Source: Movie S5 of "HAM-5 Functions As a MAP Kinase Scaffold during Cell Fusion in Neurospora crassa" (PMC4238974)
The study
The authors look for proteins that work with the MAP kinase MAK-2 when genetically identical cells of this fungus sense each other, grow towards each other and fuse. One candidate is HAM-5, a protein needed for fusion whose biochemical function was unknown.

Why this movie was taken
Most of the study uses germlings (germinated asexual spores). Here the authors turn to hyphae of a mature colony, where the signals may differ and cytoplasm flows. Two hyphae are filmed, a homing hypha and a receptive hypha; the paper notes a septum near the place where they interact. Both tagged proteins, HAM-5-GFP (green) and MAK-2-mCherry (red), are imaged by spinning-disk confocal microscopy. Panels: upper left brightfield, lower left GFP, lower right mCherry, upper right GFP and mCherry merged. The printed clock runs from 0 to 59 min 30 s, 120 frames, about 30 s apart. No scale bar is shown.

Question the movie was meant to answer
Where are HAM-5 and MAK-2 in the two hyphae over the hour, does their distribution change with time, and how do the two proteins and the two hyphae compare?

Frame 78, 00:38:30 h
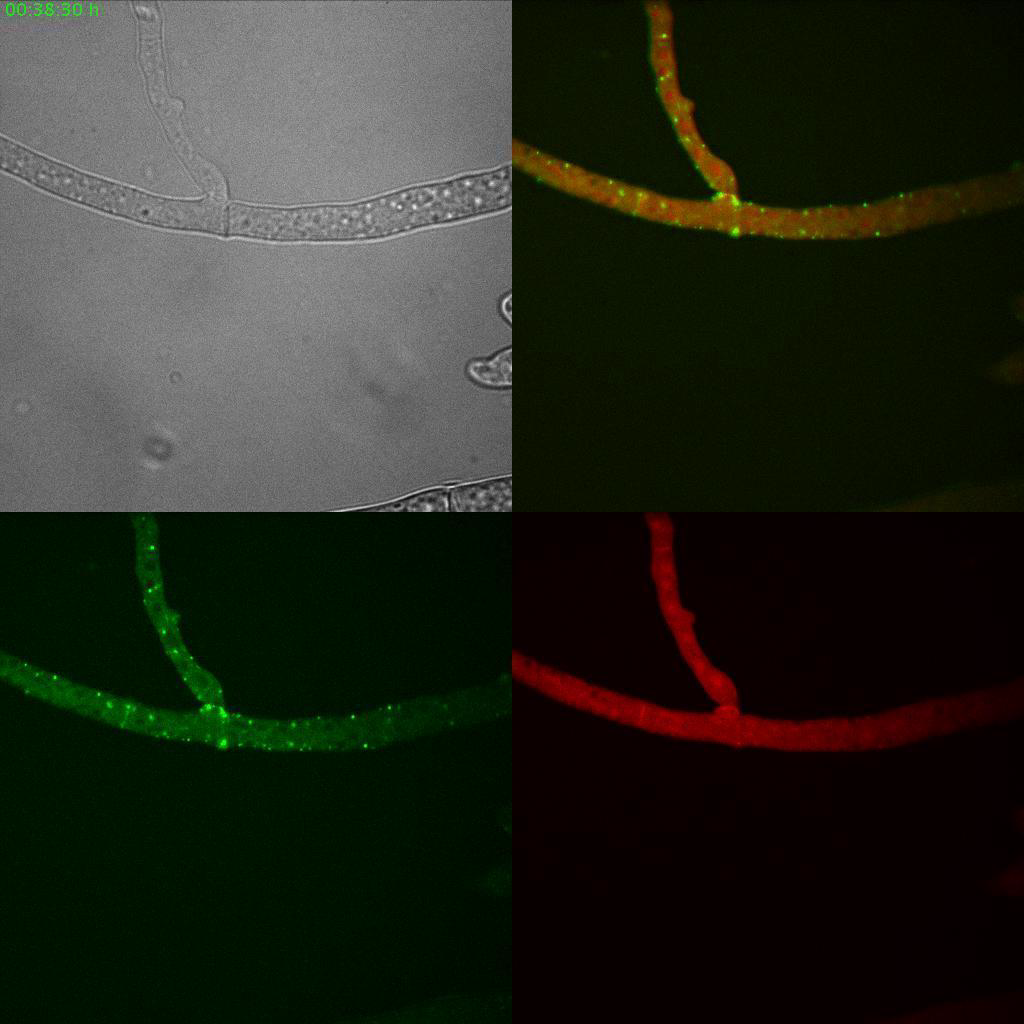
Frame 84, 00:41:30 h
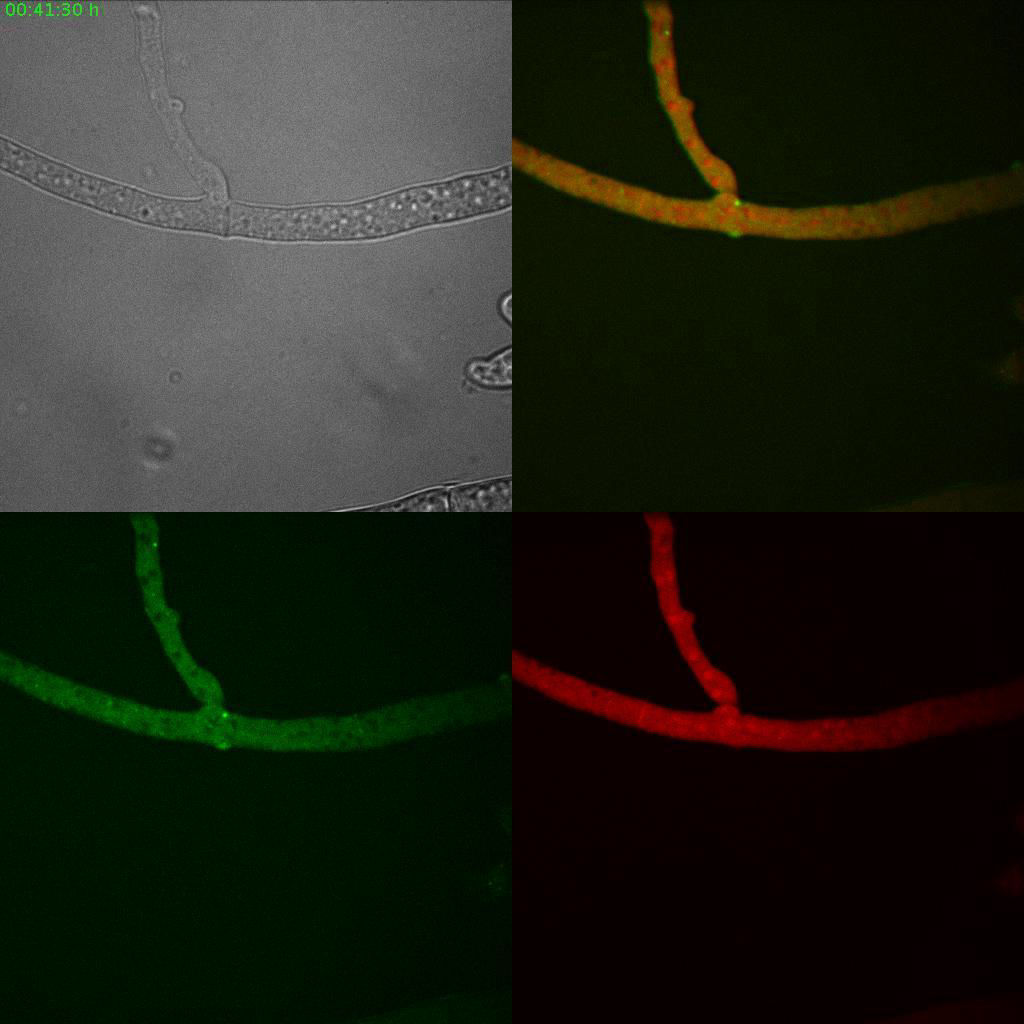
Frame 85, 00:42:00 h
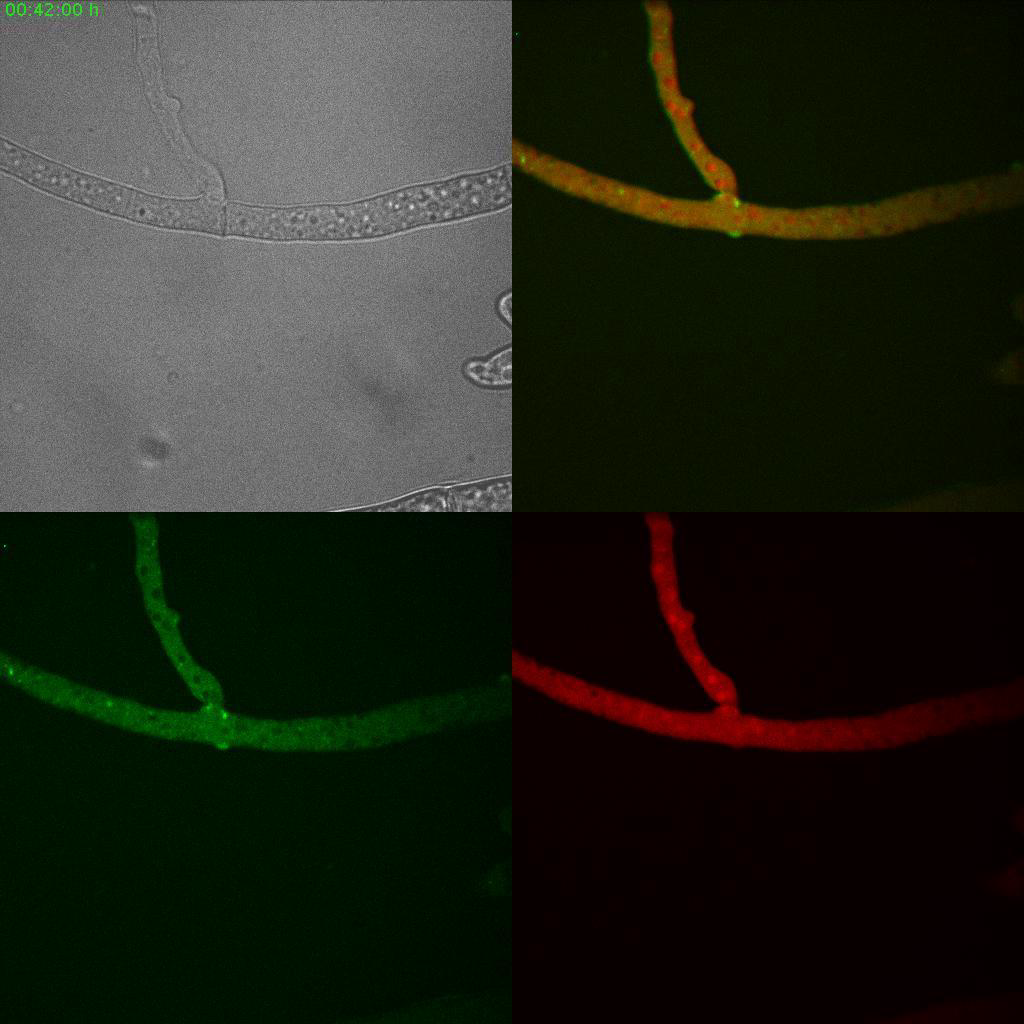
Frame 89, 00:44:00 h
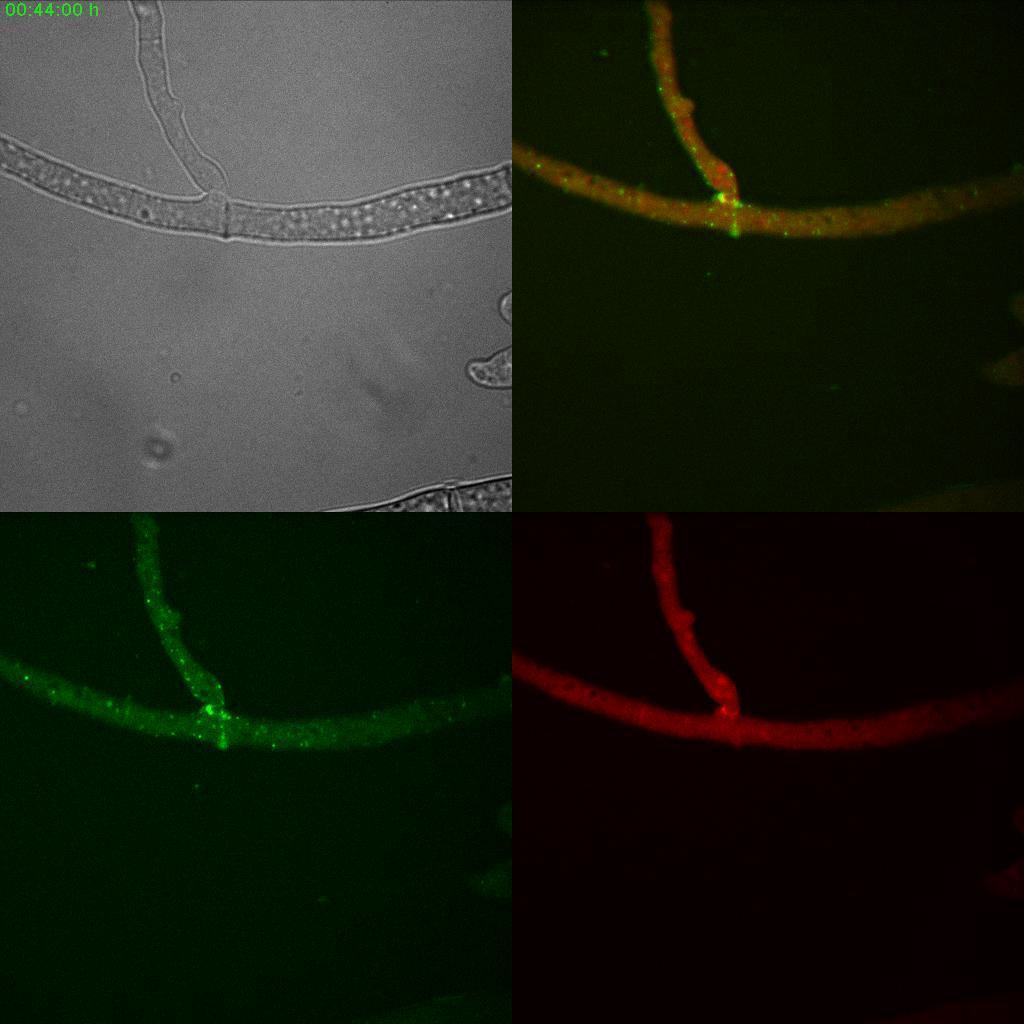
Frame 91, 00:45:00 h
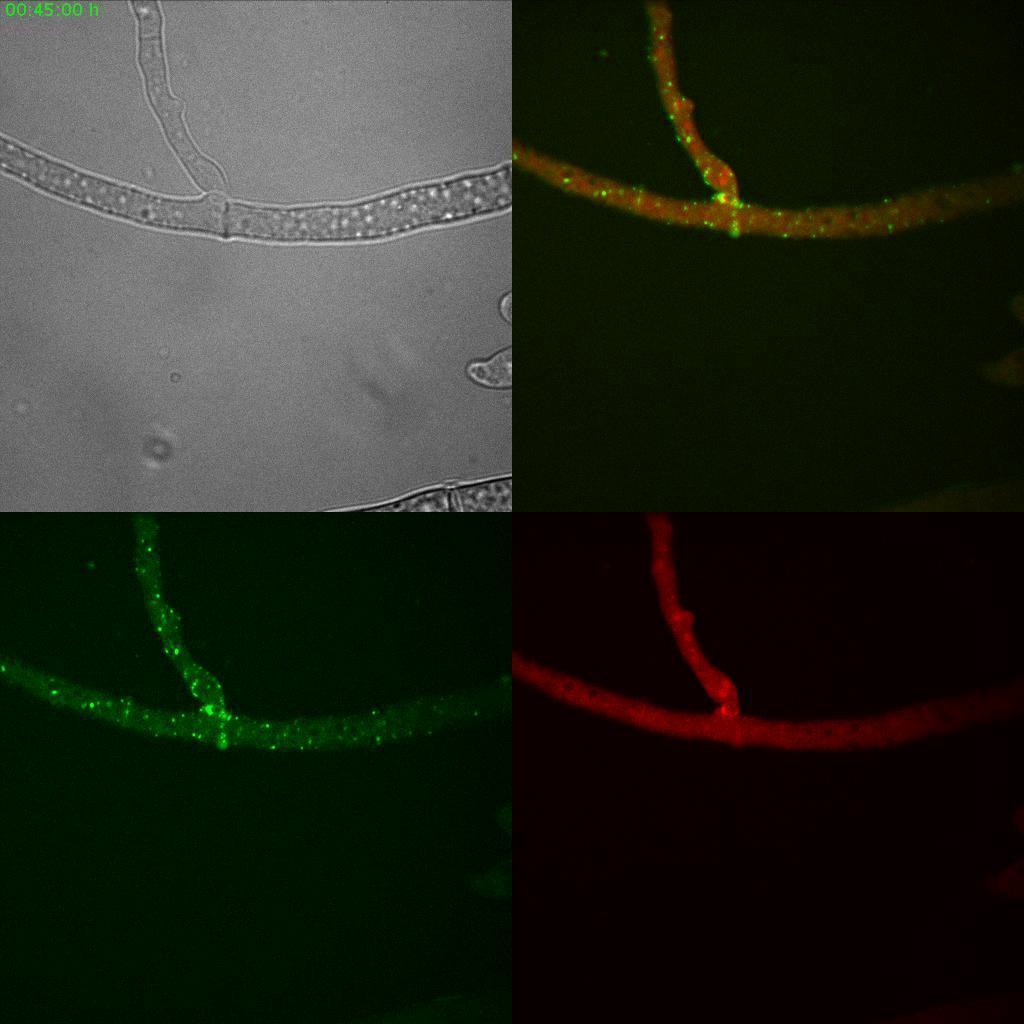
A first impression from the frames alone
A new septum forms beside the contact and HAM-5 visits it once per cycle. Seen: a thin cross-wall absent earlier becomes visible in brightfield from about 36-38 min. HAM-5 draws a line there near 37, 46 and 54 min and nearly leaves it by 57 min while the wall stays. Established: fungal septa are built by a contractile ring and wall synthesis and can isolate compartments. Inference: HAM-5 may be recruited periodically to septal membrane, and the hypha may be shortening the compartment committed to fusion. The new wall offers a site for the oscillation away from the partner.

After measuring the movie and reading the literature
Fusion proteins mark a newly forming cross-wall
In one filmed pair of fungal threads, a new cross-wall grew in one thread after the two had fused, and the fusion scaffold HAM-5 decorated it in three successive signalling cycles, in step with an older wall nearby, while its partner kinase MAK-2 marked the site as the wall was forming.

Septa divide fungal hyphae into compartments. The first reader claimed that one forms during this movie and that the fusion scaffold HAM-5 visits it once per cycle. Both parts hold, for 1 septum in 1 hypha pair and 3 of 3 cycles. What causes the septum, and what it does for fusion, could not be tested: there is no wall dye, ring marker, partner-free hypha or second event.

The wall is separate from the septum beside the contact, which is present from frame 1, and lies about 95 px away. Brightfield medians restricted to well-focused frames show nothing definite there up to frame 71 and a full-width line from frames 72-88 onward, while the old septum appears in every epoch. A focus artefact is therefore unlikely.

The HAM-5-GFP line is near background until 35 min, then peaks near 37.5, 45 and 55 min. It accompanies cytoplasmic puncta (r=0.55) and the old septum (r=0.75), and falls about 3.5-fold between cycles. The simplest account is that the new wall joins an oscillation already running in the hypha.

The first reading missed the kinase. MAK-2-mCherry rises at the two side walls at about 29 min and fills the middle by about 33.5 min, close to the published 5.5 min of septum ingrowth. The old septum shows almost no red line although its green signal is strong, which argues against bleed-through. I infer that MAK-2 marks the ingrowing septum. Whether it precedes HAM-5 is open: GFP foci sit at one edge of the site during the same frames, and HAM-5 was in its off-phase for part of that time. MAK-2 is also not steady; it tracks GFP at the site (r=0.48) and falls 1.6-fold off-phase.

Other movies give partial support. In Movie S6, a sustained HAM-5 line comes or goes at 4 of 5 existing septa, but only two are closely in step (r=0.84). In Movie S4, MEK-2-mCherry sits at septa even without HAM-5. None of the 3 opened movies shows another new septum.

The source paper reports HAM-5 and MAK-2 at puncta and septa after fusion, but I found no mention of the new wall in its text or in Figs 7, S6 and S7. The nearest paper reports dynamic co-recruitment of HAM-5 and MAK-2 to septa; another shows EOP-1 at septa during and after formation.

That the hypha shortens the compartment committed to fusion is not supported: by the paper's timing, fusion (22 min) preceded septation. What is left is one new case of a known kind.

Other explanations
1. Wall already present but out of focus. Against: focus-matched medians lack it while showing the old septum. Probability 0.04.
2. Confusion with the old septum. Against: about 95 px away and visible from frame 1. <0.02.
3. Chance alignment of GFP puncta. Against: fixed place, 3 of 3 cycles, epoch means above all null positions. <0.02.
4. Red line is a nucleus, bleed-through or offset. Against: persistent full-width line, absent at the old septum where green is strong. For: low contrast, 2 px channel offset, r=0.48 with GFP. 0.12.
5. MAK-2 and HAM-5 arrive together, HAM-5 first as edge foci and as a line only in its next on-phase. For: GFP edge foci at frames 59-67 and HAM-5 off-phase at about 32-35 min. Not excluded; about 0.45.
6. Routine septation unrelated to the partner. For: MEK-2-mCherry at septa in wild type and ham-5 deletion; EOP-1 at forming septa with normal septation in its deletion. Not excluded and preferred over a fusion-driven septum: 0.7, with 0.15 undecided.

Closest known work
Nearest: PMC4239118 (opened): dynamic co-recruitment of HAM-5 and MAK-2 to septa in communicating hyphae of the mature colony. Same: both proteins, septa, dynamics. Differs: the passages read do not describe a septum being built.
PMC13075794 (opened): EOP-1, another oscillating fusion protein, at septa during and after formation (n=8), normal septation in its deletion. Same: recruitment to a forming septum. Differs: another protein, no cycling at septa in passages read.
PMC4238974 (source, opened): recruitment of HAM-5 and MAK-2 to septa; the new septum is not mentioned.
PMC4011870 (opened): septation timetable; no MAP kinase in passages read.
PMC3400554 (opened): A. nidulans module at septa; AnFus3 partly septal in asexual structures, static.
PMC3804505 (abstract only): septation initiation network.
Left as new: one event in which HAM-5 joins the cycle at a septum as it forms, with MAK-2 signal at the site during ingrowth.

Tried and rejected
Rejected: old-septum confusion and focus artefact; green bleed-through. A look for a second new septum found only two persistent GFP lines across the receptive hypha. Dropped: HAM-5 at septal plates only after fusion, because weak signal precedes fusion. Dropped: MAK-2 held steadily at the new septum, because it tracks GFP (r=0.48). Weakened: MAK-2 strictly before HAM-5, because of GFP edge foci. In S6 the septa do not share one clock: relative to x=137, r=0.84 at x=183, 0.40 at x=247, 0.31 at x=330 and 0.07 at x=36.

